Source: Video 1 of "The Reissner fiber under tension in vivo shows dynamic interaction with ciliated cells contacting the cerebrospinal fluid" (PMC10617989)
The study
The authors image the Reissner fiber, an acellular thread made of the glycoprotein SCO-spondin that lies in the fluid-filled central canal of the spinal cord, in zebrafish larvae. They study its physical behaviour and its relation to the ciliated cells around the canal.

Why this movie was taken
It is the live recording in the basic description of the fiber; companion movies show a fixed larva and an unparalysed larva. The larva is Tg(sspo:sspo-GFP), 3 days post fertilization, mounted on its side and, according to the text, paralysed with alpha-bungarotoxin. GFP is fused to SCO-spondin, so it marks the fiber; contrast appears inverted, with GFP signal dark on a pale background. Single panel, sagittal view, rostral left, dorsal up. Spinning disk confocal, 40X objective, acquired at 40 Hz for 25 s and replayed in real time; the file seems to hold fewer distinct frames than were acquired. Clock at top left, scale bar 15 µm. The position along the body is not stated.

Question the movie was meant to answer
What is the shape of the fiber in a living larva, and does its position change over time?

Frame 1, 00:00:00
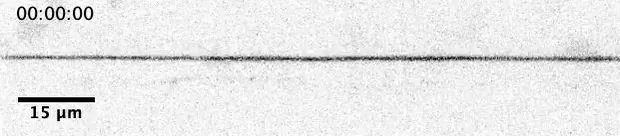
The Reissner fiber runs through the central canal as a single taut-looking thread, held in cerebrospinal fluid rather than built from cells. From other work, the subcommissural organ and, in young fish, floor plate cells secrete SCO-spondin, which assembles into the fiber and is carried slowly tailward. Ciliated cells line the canal, their motile cilia stirring the fluid, and CSF-contacting neurons extend apical processes into it. Zebrafish lacking the fiber develop a curved body axis, and the fiber is thought to help those neurons sense spinal bending. With muscle contraction blocked by alpha-bungarotoxin, any displacement should come mainly from cilia, fluid flow, heartbeat or tension in the fiber itself.

At this first moment SCO-spondin-GFP forms one unbroken line, under about 1 µm thick and nearly straight over some 120 µm, with no slack loops. That shape suits a fiber stretched along its length, but a stiff, unstretched one could look the same. The signal is uneven along the fiber, from uneven protein packing or slight departures from the focal plane. Faint signal a few micrometres ventral may be SCO-spondin at the floor plate, though the canal walls are unlabelled. Whether the fiber moves cannot yet be judged.

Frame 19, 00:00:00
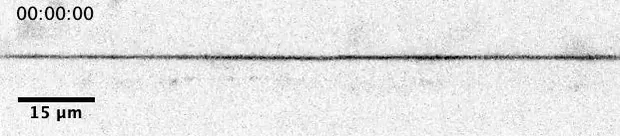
The Reissner fiber stays in place along the canal and keeps its taut-looking shape, but it already moves up and down within it. In 0.6 s it dips ventrally more than once, then rises by about 0.3 µm in its middle during the last 0.13 s, ending dorsal of where it started. A row of SCO-spondin-GFP spots about 4 µm ventral shows no matching shift, so the fiber moves within the canal rather than with the whole larva. With muscle blocked, beating cilia or pulsing fluid could push it, while tension or stiffness would keep the displacement small; these frames cannot separate them.

Those ventral spots are clearer now and stay put, which supports protein held in or on floor plate cells rather than drifting in the fluid. The denser stretches of the fiber also show no obvious slide tailward, as expected if transport is slow.

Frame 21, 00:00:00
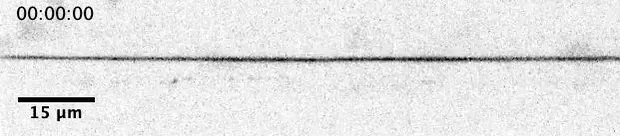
The Reissner fiber snaps back ventrally by roughly 0.35 µm in its middle within about 0.07 s, more than undoing the small dorsal shift seen just before. Its middle moves more than its two ends, which drop about 0.2 µm, giving a very shallow bow over about 120 µm. The SCO-spondin-GFP spots below it stay in place, strengthening the case that the fiber moves within the canal rather than with the whole larva.

A reversal this fast fits a thread that is nudged sideways and pulled back, rather than one drifting steadily. With muscle blocked, the push probably comes from ciliary beating or the local flow it makes; a heartbeat pulse, lasting a few tenths of a second, would have to act through a brief part of its cycle. Tension or bending stiffness probably limits the movement. The broad, smooth shape suggests neighbouring stretches move together, so a local push would be spread along the fiber. One reversal cannot establish a rhythm.

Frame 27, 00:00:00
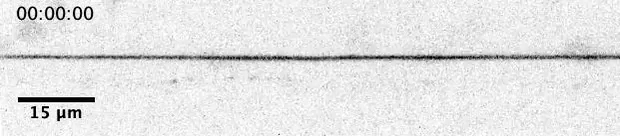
The Reissner fiber swings back dorsally, its second reversal in a quarter of a second, so it is moving back and forth within a narrow band of the canal rather than drifting. The SCO-spondin-GFP spots below it do not rise with it, which again argues against the whole larva moving.

The fiber does not rise all at once. Its rostral stretch lifts first, the middle follows, and the caudal stretch holds still for the first 0.07 s, then climbs furthest, about 0.35 µm against 0.2 µm rostrally. The shallow bow becomes a slight tilt with the caudal side high. This qualifies my earlier remark that neighbouring stretches move together: they are coupled, but here with a delay of about a tenth of a second. The delay could mean a bend travelling tailward along the fiber, or separate pushes from cilia or fluid at different places, with tension or stiffness limiting both. One sequence cannot decide between them, nor show whether the motion has a regular beat.

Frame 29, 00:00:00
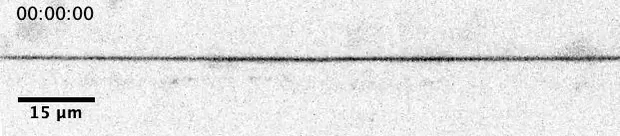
The Reissner fiber swings ventrally again, its third reversal within the first second, so it keeps returning to the same narrow band of the canal. The drop takes about 0.07 s and grows toward the tail: about 0.15 µm at the rostral end, 0.25 µm in the middle and 0.3 µm in the caudal stretch. The SCO-spondin-GFP spots ventral to the fiber do not drop with it, so whole-larva movement remains an unlikely cause.

This weakens my earlier picture of a bow centred on the middle, since the caudal stretch now moves most. Different stretches are displaced by different amounts at different moments, probably because cilia or local fluid flow push unevenly along the canal, although a bend passing along the fiber is also possible. The thread stays unbroken and almost straight, so tension or stiffness probably still limits each push. The reversals are too few to establish a rhythm.

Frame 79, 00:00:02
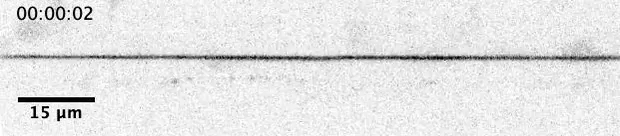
The Reissner fiber keeps fluctuating around the same level, between about 0.9 and 2.6 s. It is displaced nearly all the time: its mean position turns around by more than 0.1 µm about nine times in 1.7 s, within a band of about 0.3 µm, and it happens to end high, about 0.25 µm dorsal of where it began. The SCO-spondin-GFP spots ventral to it hold their level.

Near 1.6 to 1.7 s the rostral stretch rises and then falls by 0.1 to 0.2 µm while the caudal stretch does the opposite, so the thread also rocks. One push shared along the canal cannot produce this; separate local pushes or a long bend could. The repeated returns suggest a continuing push opposed by tension or stiffness. From other work, zebrafish hearts beat two to three times a second (PMC8533103) and cilia of the embryonic central canal about 13 to 45 times (PMC6989091), so the irregular, faster turns here look more like the work of cilia than of a steady heartbeat. A tiny ventral dip near the middle stays at the same place while the fiber moves, so it is probably a fixed irregularity rather than a travelling bend.

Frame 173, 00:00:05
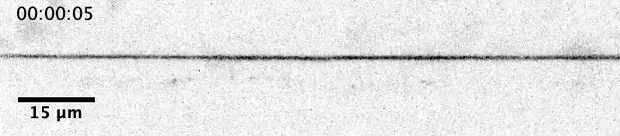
The Reissner fiber shifts to a more dorsal level. Near 2.9 s it jumps dorsally by about 0.15 to 0.25 µm within 0.07 s, and although it then swings back, its average position over the next three seconds stays some 0.1 to 0.15 µm above that of the first two and a half. The SCO-spondin-GFP spots ventral to it rise by no more than a few hundredths of a micrometre, so the thread has changed place within the canal.

Around the new level it keeps fluctuating, with about five turns a second. The caudal stretch ranges most, over nearly 0.5 µm, from a low near 4.1 s to a high near 4.9 s; the rostral stretch covers about 0.3 µm. So the fast motion is superimposed on a slower one, perhaps from a change in average flow, ciliary activity or tension; the frames cannot say which.

The small ventral dip near the middle has kept its place, as have the denser stretches of the fiber. From other work the fiber is renewed tailward over days (PMC8487547), too slow to show here, so a dip carried with the fiber and one held by the canal cannot yet be told apart.

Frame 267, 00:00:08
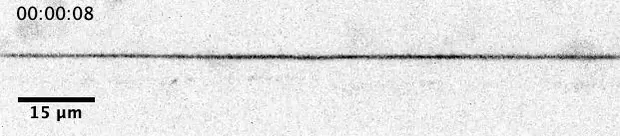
The Reissner fiber keeps fluctuating and its average level creeps dorsally again, by about 0.1 µm near 7 s, while the SCO-spondin-GFP spots ventral to it rise by only about 0.02 µm. It does not rest: it turns around by more than 0.1 µm about four times a second throughout, and ends high, about 0.15 µm above its start.

The rostral stretch takes a full part, ranging over some 0.4 µm, about as far as the caudal stretch. Near 8.3 s the two part: the rostral stretch dips to about 0.2 µm below its position a moment earlier while the caudal stretch stays high, and the tilt is gone 0.07 s later. No stretch looks permanently clamped, which fits pushes that vary in place and time, probably from cilia or local flow, with tension or stiffness returning the thread. The turns are irregular and no steady heartbeat rhythm stands out. The small mid-fiber dip stays in place, and no slack or tailward slide appears.

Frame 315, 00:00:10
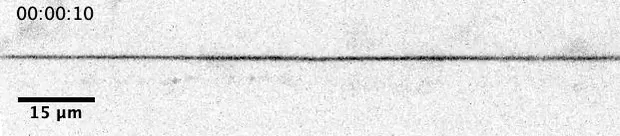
The Reissner fiber ends this interval displaced ventrally along the whole visible stretch, by about 0.2 to 0.3 µm from rostral to caudal. Most of that comes in one fall of about 0.1 to 0.2 µm in the last 0.07 s, after several smaller swings. The SCO-spondin-GFP spots ventral to it hold their level, so the fiber has moved within the canal.

Before that, near 9.7 to 9.8 s, the thread tilts: its caudal stretch sinks as much as 0.2 µm below its average level while the rostral stretch stays high, and the caudal side recovers within 0.07 s. The fiber thus shows two kinds of motion, rocking and moving as a whole. The common fall at the end could come from a push shared along the canal, such as a change in flow, or from one broad push spread by the coupled thread; the rocking needs unequal pushes, probably from cilia or local flow. The fiber stays almost straight and keeps its mid-fiber dip in place, which still fits tension or stiffness limiting the bend.

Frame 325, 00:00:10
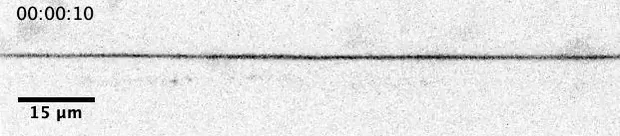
The Reissner fiber recovers from its ventral displacement: within a third of a second the whole visible stretch moves about 0.2 to 0.3 µm dorsally. The earlier dip was therefore a passing excursion. The SCO-spondin-GFP spots ventral to the fiber do not rise with it, so the return again happens within the canal.

The return is uneven in time. The whole thread rises together by about 0.15 to 0.2 µm in the first 0.13 s. The caudal stretch then falls most of the way back and the middle by about half, while the rostral stretch holds, and all of them lift again at the end. A smooth elastic recoil would not reverse partway, so fluid flow or cilia probably kept pushing meanwhile, most strongly on the caudal side. Each step takes about a tenth of a second or less, enough for one or a few ciliary beats at the rates known from other work. The mid-fiber dip stays in place, and no slack appears.

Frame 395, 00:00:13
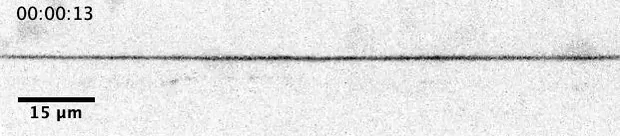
The Reissner fiber sits high for about a second and a half, then moves ventrally and ends the interval there. From about 11 to 12.4 s its average level is some 0.1 µm dorsal of the seconds before, but it is not at rest: it still shifts by about 0.05 µm, and sometimes by 0.1 µm or more, in 0.07 s. Near 12.6 s the rostral stretch dips alone by about 0.15 µm and recovers, then between 13.0 and 13.1 s the whole thread falls by about 0.25 µm. The SCO-spondin-GFP spots ventral to the fiber keep their level, so the movement again occurs within the canal.

The last fall is nearly equal along the fiber, with the rostral stretch going first. It could follow a change in flow shared along the canal or a rostral push passed on through the coupled thread. A high spell, a local dip and then a fall suggest irregular forcing, probably by cilia or fluid flow, rather than a steady heartbeat. The fiber stays nearly straight with its mid-fiber dip in place, as expected if tension or stiffness still limits bending.

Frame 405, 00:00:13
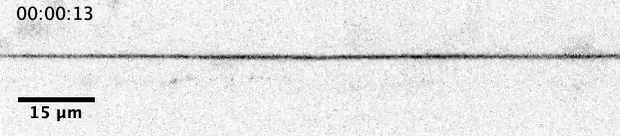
The Reissner fiber returns dorsally by roughly 0.2 to 0.3 µm over a third of a second, while the SCO-spondin-GFP spots ventral to it keep their level. This excursion, like the one near second 10, was therefore temporary.

The return starts at once but unevenly. The rostral stretch lifts by about 0.13 µm in the first 0.07 s while the middle and caudal stretches barely move; the thread then climbs in small steps, and the caudal stretch makes its largest step, 0.1 µm or more, at the very end. A rise that begins rostrally and finishes caudally could be a release passing along the coupled thread, or separate pushes easing in turn. A gradual climb is what a tensed or stiff thread would do as the flow or ciliary push on it weakens, although a new push from the ventral side could look the same. The mid-fiber dip moves dorsally with the thread but keeps its place along it, so it is probably not a point pinned to the canal wall.

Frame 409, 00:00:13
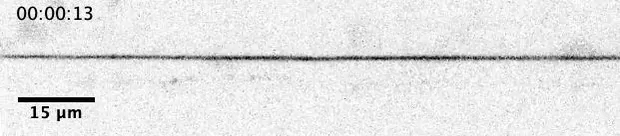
The Reissner fiber moves ventrally again soon after its return, this time with the caudal stretch leading. That stretch drops about 0.15 µm and then about as much again, the middle falls roughly 0.2 µm, and the rostral stretch sinks about 0.15 µm, mostly in the second half. The SCO-spondin-GFP spots ventral to it stay level, so the motion is again within the canal.

The push may have begun nearer the tail and spread rostrally through the coupled thread, or separate pushes may have arrived in turn. Since the rostral stretch led the last two movements and the caudal stretch leads this one, no single direction of travel holds, which favours pushes from different places.

The whole drop takes about 0.13 s. Central canal cilia in embryos beat some 13 to 45 times a second (PMC6989091), so a few strokes fit into it. A brief phase of the heartbeat pulse is also possible.

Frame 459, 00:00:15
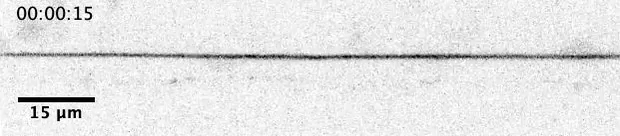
The Reissner fiber fluctuates less than usual for about 1.5 s, then jumps dorsally all along its length within 0.07 s, by about 0.25 µm. Until then it turns around several times within about 0.2 µm, calmest near 14.6 s. The rostral stretch ends highest, about 0.4 µm above its starting level; the middle and caudal stretches end almost 0.3 µm higher than at the start. The SCO-spondin-GFP spots ventral to the fiber do not rise, so the thread again moves within the canal.

The rostral position is the most dorsal it has reached so far. Because the whole visible stretch jumps together, a push shared along the canal or a broad one spread by the coupled thread is enough; the extra height rostrally was partly there before the jump. A calm spell followed by one abrupt jump shows no clear heartbeat rhythm and fits irregular forcing by cilia or flow. The fiber tilts slightly and stays nearly straight, as expected if tension or stiffness spreads the push over tens of micrometres. Whether this displacement reverses is not yet visible.

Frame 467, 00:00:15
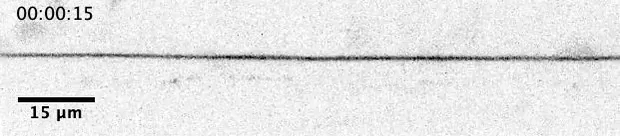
The Reissner fiber partly reverses its dorsal excursion, but its two ends part ways. The rostral stretch sinks about 0.25 µm, then rises by about 0.15 µm in the last 0.07 s, finishing within roughly 0.1 µm of its raised position. Meanwhile, the middle and caudal stretches drift ventrally and make their largest single step last, dropping about 0.25 µm and 0.35 µm in all. The SCO-spondin-GFP spots ventral to the fiber stay level, so the thread is tilting within the canal.

A single push shared along the canal cannot by itself explain rostral and caudal stretches moving in opposite directions at the same moment. Different local pushes from cilia or flow, or a long, shallow bend passing along the fiber, fit better; a heartbeat pulse could still add to them. The tilt, more than 0.3 µm from one side to the other, is the largest so far. The fiber stays nearly straight and without slack, its tilt spread over tens of micrometres, which fits tension or stiffness resisting sharp bends.

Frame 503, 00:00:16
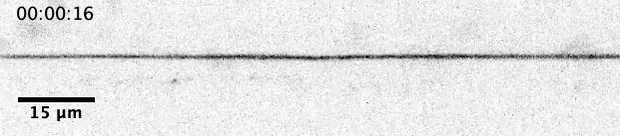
The Reissner fiber loses its tilt almost at once, as its two ends swap direction: within 0.07 s the rostral stretch sinks about 0.25 µm and the caudal stretch rises about 0.2 µm. The tilt partly returns 0.07 s later and fades, and the thread then swings up and down more or less as a whole, with about four turns a second. At the end the middle and caudal stretches rise once more and the caudal part finishes about 0.35 µm above its start, with the rostral part about 0.2 µm below its own. The SCO-spondin-GFP spots ventral to the fiber stay level.

The tilt was therefore a rocking motion that reverses in under a tenth of a second, as fast as the up-and-down swings. Opposed movement of the ends, seen here again, strengthens the case that cilia or local flow push different stretches separately, although a long bend travelling along the fiber could look similar. A uniform heartbeat pulse cannot explain it alone.

The mid-fiber dip keeps its place as the stretches around it rock, so it is probably a local irregularity in the thread. Tension or stiffness still keeps the fiber nearly straight.

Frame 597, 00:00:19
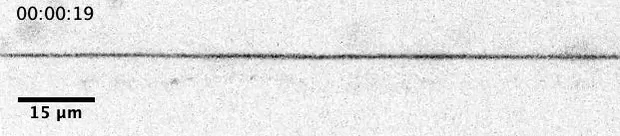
The Reissner fiber keeps fluctuating, now around a slightly more dorsal level for a while. Between about 17 and 18.5 s its average position is some 0.1 µm dorsal of the seconds before; it sinks back by about 0.05 to 0.1 µm near 19 s, then climbs by about 0.25 µm in the last 0.13 s. Its rostral stretch finishes about 0.25 µm dorsal of its start, the middle somewhat less, and the caudal stretch level or slightly lower, so the rostral side is high again. The SCO-spondin-GFP spots ventral to the fiber do not rise with it.

It turns around by more than 0.1 µm about four times a second throughout, which fits continuing pushes, probably from cilia or local flow, opposed by tension or stiffness. The slower rise and fall of the average level may reflect changing flow or ciliary activity along the canal. No heartbeat rhythm stands out.

The mid-fiber dip keeps its place and its depth, about 0.15 µm, while the caudal stretch settles toward the level of the rest. That supports a fixed irregularity that rides with the thread.

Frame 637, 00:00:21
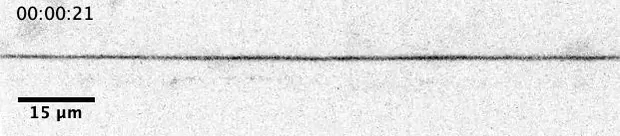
The Reissner fiber settles at a dorsal level for most of a second, then drops ventrally along its whole visible length within about 0.2 s. After a brief dip near 20 s it climbs, and from about 20.3 to 21 s it stays high and unusually steady, within about 0.1 µm. The final drop is roughly 0.3 µm in the rostral and middle stretches and 0.2 µm caudally, while the SCO-spondin-GFP spots ventral to the fiber keep their level.

The stretches now move in the same direction, unlike the opposed ends seen near seconds 15 and 16, so a change in flow shared along the canal or one broad push spread by the coupled thread is enough here. A steady hold that ends in a fall within 0.2 s suggests that something kept the fiber dorsal and then let go or was overcome, perhaps a change in flow or in ciliary beating, though neither is visible. The mid-fiber dip keeps its place. Whether tension or stiffness returns the fiber is not yet visible.

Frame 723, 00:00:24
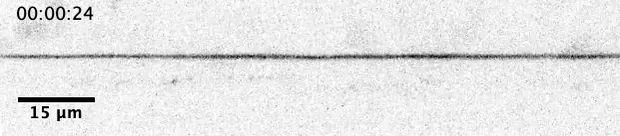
The Reissner fiber stays lower than before its drop: over these three seconds its average level is 0.1 to 0.15 µm ventral of the level it held near 21 s, although it touches that height again at the very end. The caudal stretch recovers first, within about 0.6 s, while the rostral stretch stays low until about 22.3 s, so the thread is tilted with its caudal side high by up to 0.25 µm. The tilt then turns over: the caudal stretch sinks, and near 23.1 s the rostral side is about 0.2 µm higher. In the last 0.07 s the middle and caudal stretches jump dorsally by 0.2 to 0.3 µm. The SCO-spondin-GFP spots ventral to the fiber keep their level.

Unequal recovery of the two sides fits cilia or local flow acting differently along the canal, while tension or stiffness keeps the thread nearly straight.

Over some 24 s the fiber shows no slack, but it has not kept one resting line: its average level is now about 0.2 µm dorsal of the first two seconds, reached in steps, with faster swings on top. With muscle blocked, the push probably comes from cilia or fluid.

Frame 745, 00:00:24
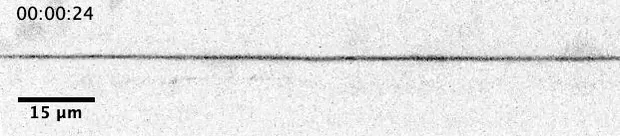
The Reissner fiber is pushed ventrally again just after its high point, mostly on the caudal side. The stretch caudal to the middle drops about 0.35 µm within roughly 0.13 s, comes back by about 0.2 µm over the next third of a second, then sinks again to about 0.4 µm below its start. The rostral end moves by no more than about 0.1 to 0.2 µm and finishes where it began, and the SCO-spondin-GFP spots ventral to the fiber stay level.

Such an uneven push fits local cilia or flow better than a uniform heartbeat pulse. The partial return followed by a second drop suggests varying force opposed by tension or stiffness.

The mid-fiber dip keeps its place and depth as the caudal stretch sinks beside it, so it is probably an irregularity that rides with the thread.

The thread is nearly straight but still moving.

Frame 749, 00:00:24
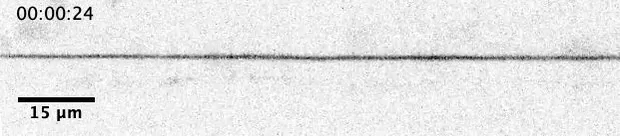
The Reissner fiber recovers part of its last ventral displacement. In about 0.07 s its middle and the stretch just caudal to it rise by about 0.2 µm, the rostral stretch by about 0.1 µm, and in the next 0.07 s the middle falls back by roughly 0.1 µm and the rest by less. The SCO-spondin-GFP spots ventral to the fiber stay level.

The low caudal position was another temporary excursion. A rise this quick and strongest around the middle fits ciliary strokes or local flow better than a heartbeat pulse alone, although tension or stiffness returning the thread as a push eased could look the same. The mid-fiber dip stays at the same place. The thread remains nearly straight while still fluctuating.

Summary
The Reissner fiber is a thread of secreted SCO-spondin suspended in cerebrospinal fluid, where ciliary flow and pressure pulses can push it while tension or bending stiffness resists. Throughout the 25 s shown, SCO-spondin-GFP forms one unbroken, nearly straight line over about 120 µm, without slack. The fiber hardly ever rests: it swings dorsoventrally, usually by 0.1 to 0.3 µm, and turns around about four times a second, with single shifts of 0.3 µm in under 0.1 s. Most of this motion (about 85%) is the whole visible stretch moving together; a smaller part (about 10%) is rocking, with rostral and caudal stretches moving in opposite directions, seen from the second second onward and strongest near second 15. Beneath the swings its average level changes slowly: it rises about 0.2 µm dorsally over the first 7 to 9 s, is highest near 17 to 21 s, and falls by 0.1 to 0.15 µm after 21 s. SCO-spondin-GFP spots ventral to it do not follow the swings and shift by under 0.05 µm overall, so the fiber moves within the canal. With muscle reportedly blocked, cilia or fluid flow probably drive this. No tailward slide shows, as expected from transport over days known from other work (PMC8487547).

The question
In this living larva the fiber is a thin, continuous, nearly straight thread, and its position does change over time, over a range of about 0.6 to 0.7 µm dorsoventrally. The movie answers the shape question clearly for this stretch: the frames at 00:00:00, 00:00:13 and 00:00:24 all show an almost straight line. It also answers the movement question for this plane: the swings are many times larger than the residual jitter of the fiber in the companion fixed larva, which stays within about 0.1 to 0.2 µm. No steady rhythm at the heart rate of two to three beats a second appears; one shifting the whole stretch by more than about 0.03 µm should have shown. Ciliary beats are too fast to resolve here. One plane cannot show left-right motion. Straightness suggests tension, and in a companion recording a fiber cut by laser leaves the field of view, as a tensed thread would. The movie itself does not identify what pushes the fiber; in another companion recording a motile cilium sweeps onto it, so direct ciliary contact is possible beside flow, and thermal motion is not excluded.

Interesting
1. Rostral and caudal stretches repeatedly moved in opposite directions, clearest at 00:00:15. Sometimes the rostral stretch led and sometimes the caudal one, with no consistent delay. Cilia may push different stretches separately, or long bends may travel both ways along the fiber. Confidence is high that it rocks, low on the cause. Imaging cilia and fiber together, and in cilia-motility mutants, would help separate these.

2. The average level of the fiber shifted by about 0.2 µm over seconds, with a jump near 00:00:02 and a fall at 00:00:21, while the ventral spots stayed. Changes in flow, ciliary activity or tension could do this. Confidence is high for the shift, low for its cause. Longer recordings with tracked particles in the fluid would test whether flow changes with it.

3. A shallow mid-fiber dip, about 0.15 µm deep, stayed at one place along the fiber and rode up and down with it. It is probably a local irregularity in the thread, though a contact with a cell process or cilium could also bend it. Longer imaging would show whether it travels tailward with the fiber or stays with the canal.

4. SCO-spondin-GFP spots about 4 µm ventral to the fiber stayed level while it moved. They may be protein in or on floor plate cells, or material deposited beside the fiber. Confidence is high for their stability, low for their identity. A floor plate membrane marker and photobleaching could test location and turnover.

